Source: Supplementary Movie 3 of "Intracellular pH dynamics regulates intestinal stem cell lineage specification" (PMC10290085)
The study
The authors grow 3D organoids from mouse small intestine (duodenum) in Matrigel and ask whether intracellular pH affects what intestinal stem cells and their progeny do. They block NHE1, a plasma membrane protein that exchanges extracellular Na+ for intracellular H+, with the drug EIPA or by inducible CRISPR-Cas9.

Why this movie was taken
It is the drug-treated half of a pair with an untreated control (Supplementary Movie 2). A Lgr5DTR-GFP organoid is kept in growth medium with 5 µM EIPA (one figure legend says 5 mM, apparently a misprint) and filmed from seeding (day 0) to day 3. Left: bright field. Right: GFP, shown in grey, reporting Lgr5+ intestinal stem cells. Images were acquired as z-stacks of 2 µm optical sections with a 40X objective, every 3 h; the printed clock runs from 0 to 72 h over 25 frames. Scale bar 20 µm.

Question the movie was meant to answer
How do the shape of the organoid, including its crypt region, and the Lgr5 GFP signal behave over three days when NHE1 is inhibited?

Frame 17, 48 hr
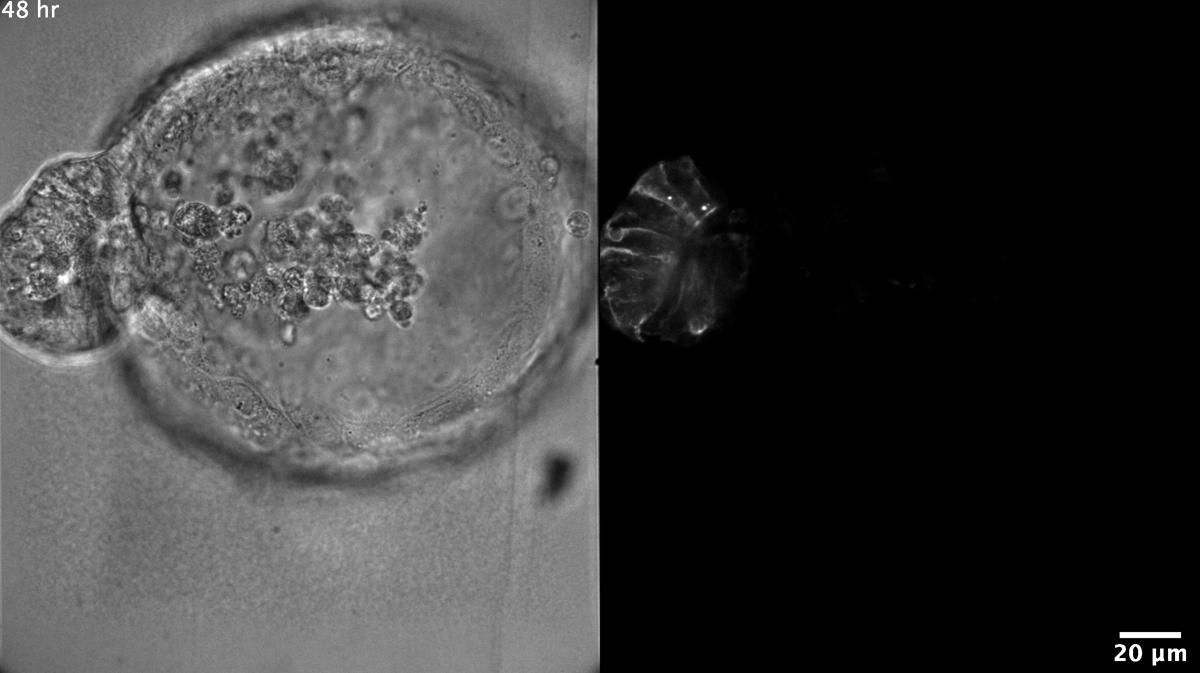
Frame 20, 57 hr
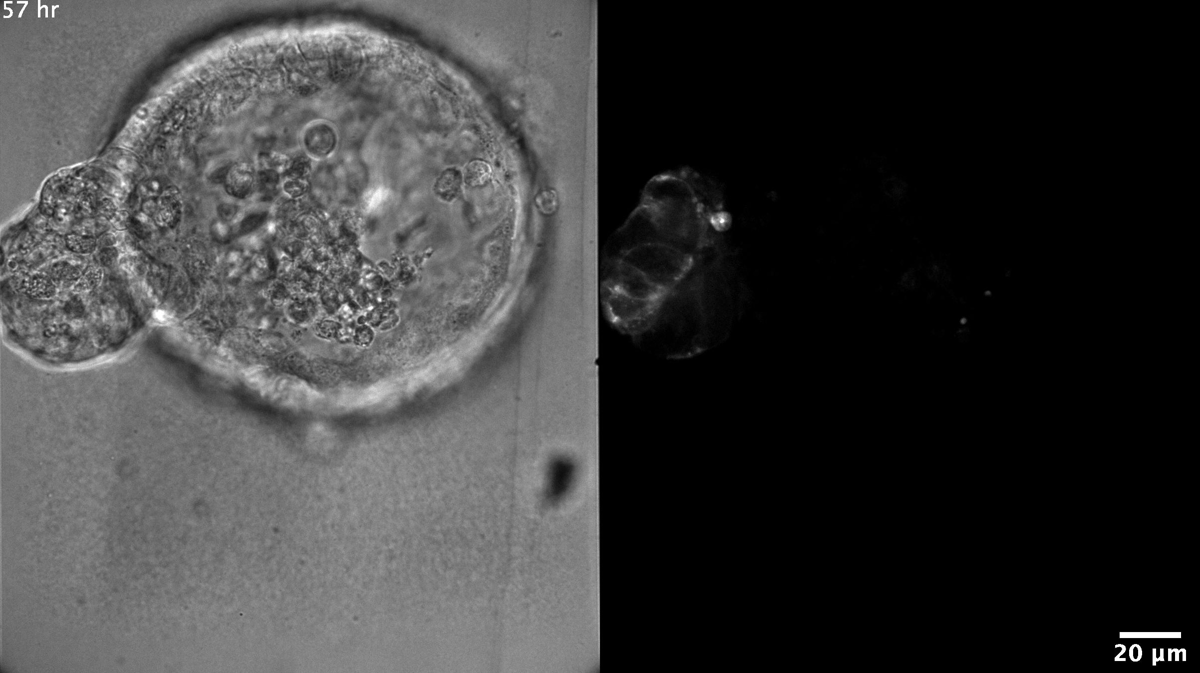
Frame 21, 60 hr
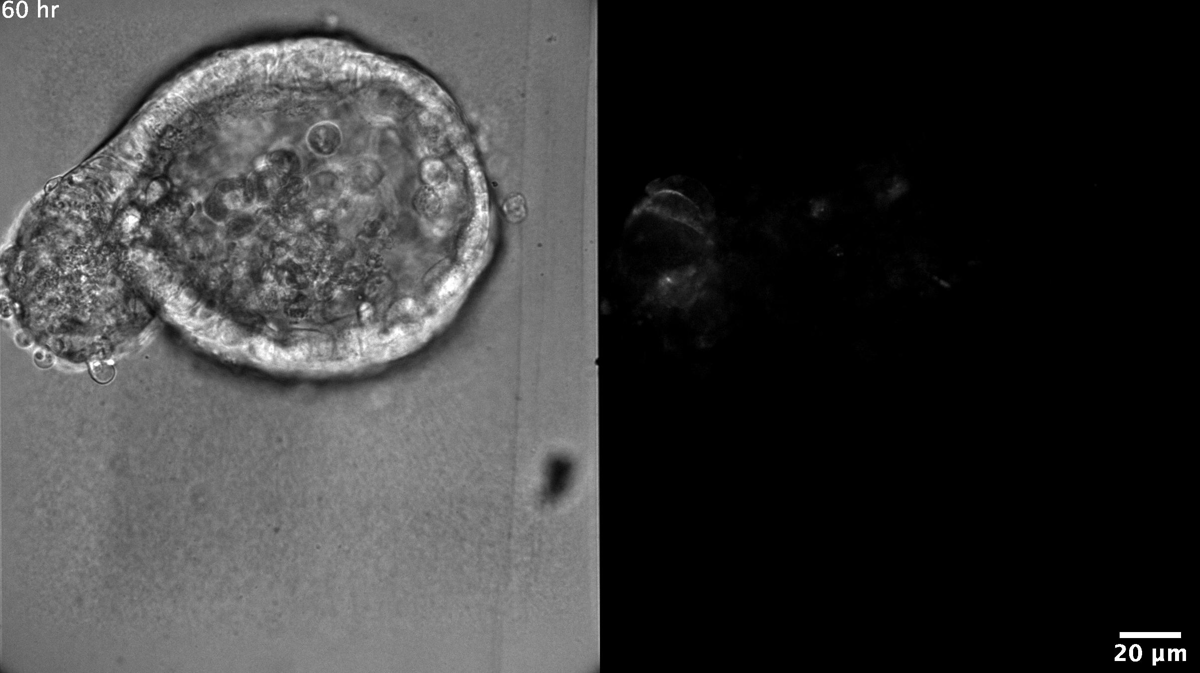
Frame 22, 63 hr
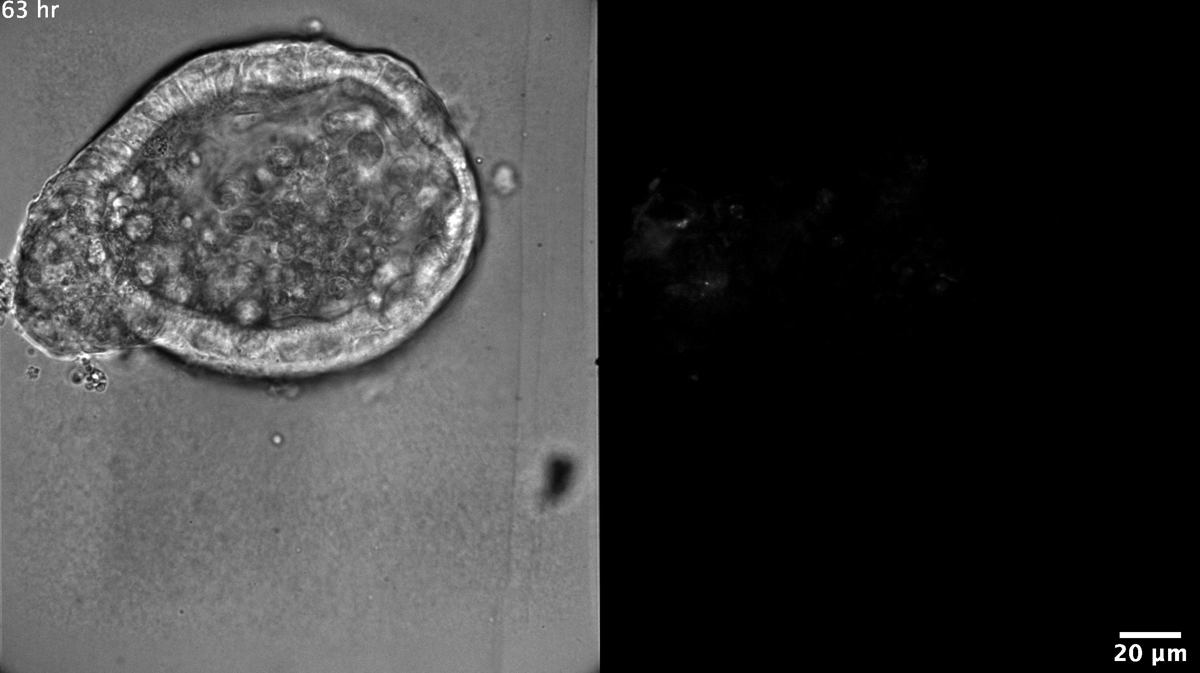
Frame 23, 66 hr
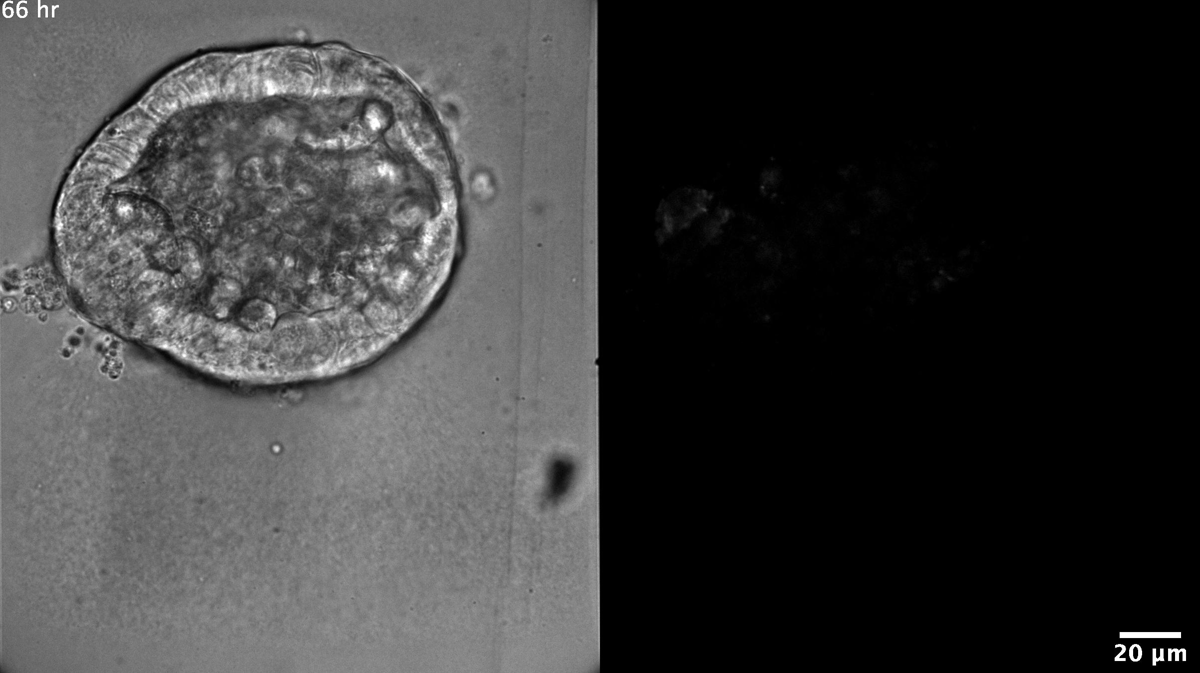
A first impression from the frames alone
A late, compartment-selective failure: the lumen empties, then the Lgr5+ crypt breaks down while the cyst epithelium survives. Seen: the cyst is inflated through 54 h, smaller at 57 h and much smaller at 60 h. The crypt keeps its size at 57 h, turns dark and granular at 60 h with small bodies on its basal side, flattens at 63 h and is gone by 66 h. Lgr5-GFP slips slightly by 54 h, then drops sharply by 60 h. The cyst wall remains an ordered columnar sheet. Inference: after about two days of NHE inhibition the niche reaches a threshold and dies or loses identity within about 6-9 h, instead of declining gradually. The trigger could be acid or volume stress in crypt cells, or barrier failure. This differs from simple failure to bud, because a populated crypt is formed and then lost.

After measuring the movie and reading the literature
Drug-treated gut organoid deflates as its crypt disappears
In one mouse gut organoid kept for over two days in an NHE-blocking drug, the swollen cavity shrank and the only stem-cell crypt lost its glow, shed debris and disappeared within about 12 hours while the rest of the wall survived; which came first, and why, cannot be told from this film.

The claims about cause could not be tested: this film has no death, leak or pH marker, a frame only every 3 h, and one organoid with one crypt.

What is seen is clear. In 1 of 1 EIPA-treated Lgr5-GFP organoid the cyst inflates until 54 h, then its outline area drops from 267,660 to 156,620 pixels by 60 h and its height from about 177 to 129 µm. Crypt GFP falls from 656,291 to 246,276 in those six hours and to 73,743 by 66 h. The two steps of about -50% at 60 and 63 h are larger than any other in this movie or the control. Stage shift is small and bright-field sharpness in the crypt is unchanged while GFP falls. Basal blebs at 60 h and debris at 63 h sit at the crypt; by 66 h smooth epithelium covers the site and the remaining wall is an ordered columnar sheet.

The order is not resolved. The 11% GFP slip at 54 h is no larger than normal changes elsewhere, and rounded, punctate GFP cells seen at 51-57 h also occur at 27-39 h in the healthy crypt. The large GFP steps follow the largest fall in area, which fits a lumen-first sequence but does not prove it.

The best reading is that crypt cells die and are shed in the same window as the lumen loses fluid. Against it, the measured debris excess is modest, the control also has debris outside its buds, the authors found no rise in caspase-3 with an assay they thought possibly insensitive, and day 3 PI lies in the lumen in both conditions. Deflation alone is an uneasy explanation, since published deflation promotes budding. NHE1 itself may not be the target: EIPA can kill spheroids lacking NHE1.

Generality is doubtful. The collapse is absent from the one other EIPA movie, which covers 16 h, and from both controls opened. The paper's Fig. 4g shows many EIPA crypts at day 3 still holding Lgr5+ cells, and Fig. 5g shows EIPA crypts persisting.

The source already says EIPA buds are typically not retained, and Fig. 2a shows before and after but not the collapse. What remains new is its timing and compartment contrast in a single organoid. The deciding experiment is frequent imaging of many EIPA, cariporide and NHE1-knockout organoids with luminal dextran and a live death dye.

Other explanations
1. Deflation first (rupture or leak of an over-inflated cyst), then crypt damage or flattening. For: the two large GFP steps (60, 63 h) follow the largest area fall (57 h). Against: published osmotic deflation of about 60% drives budding, not bud loss. About 35%.
2. EIPA toxicity independent of NHE1. For: EIPA kills spheroids even with NHE1 knocked out, with vacuolization, while cariporide does not. Against: other cell types, blots at 10 µM; here 5 µM was chosen for viability and budding resumes after wash-out. About 35% as root cause; can combine with either order.
3. Phototoxicity of GFP+ cells. For: selective to GFP+ region. Against: the matched control keeps its buds; n = 1 each. About 10%.
4. Chance collapse of one organoid, unrelated to drug. For: 0 of 1 repeat, n = 1; Fig. 4g and 5g show persisting EIPA crypts. Against: paper says EIPA buds are typically not retained. About 25%, not exclusive.
5. Lgr5 identity loss with bud flattening, no death. For: columnar sheet at the site by 66 h. Against: blebs, debris and speed. About 20%.
6. Acid quenching of GFP: may exaggerate the fall, cannot remove the bud. Untested.
7. Bleaching, drift or bright-field defocus: rejected as main cause.

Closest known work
Nearest: PMC10290085, the source (opened). Same organoid: bud not retained, fewer Lgr5+ cells. Left as new: only the timing in this single organoid, i.e. abrupt bud loss in the same window as deflation with a surviving wall.
PMC7118118 (opened, passages): EIPA/HMA kill spheroids independently of NHE1, with vacuolization and paraptosis-like death; no lumen, crypt or gut organoid.
PMC11999871 (opened, passages): lumen volume controls crypt shape in gut organoids; deflation promotes budding, established buds resist inflation. Here deflation goes with bud loss.
PMC9079111 (opened, passages): PI permeability assay for mouse gut organoids; method only.
PMC6054609 (abstract only): laser ablation of one to three crypt cells in vivo is repaired within about two hours; here the crypt is not restored.
Tan et al. 2021 (cited by the source for crypt loss after Lgr5+ cell loss): not found by search, not opened, and possibly closer than any of these.

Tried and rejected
Drift, bright-field defocus, repeated frames and illumination change: rejected. Bleaching: rejected by step size against the control.
My own earlier claim that crypt trouble begins no later than deflation: withdrawn, because similar rounded and punctate cells occur at 27-39 h and the 54 h GFP slip is within normal variation. The first reader's lumen-first order is also unproven; it fits the large steps but not at 3 h resolution.
Crypt darkening at 60 h: not supported. 'Crypt keeps its size at 57 h': fair in bright field, but it is clipped and GFP-positive area is already 16% below 54 h (15,184 to 12,692 px).
Debris count: weak support, contaminated by wall edges and shadow.
The first segmentation returned nothing and was replaced; it does not cleanly separate crypt from cyst, so area is whole-organoid. Nine literature searches found no matching report.

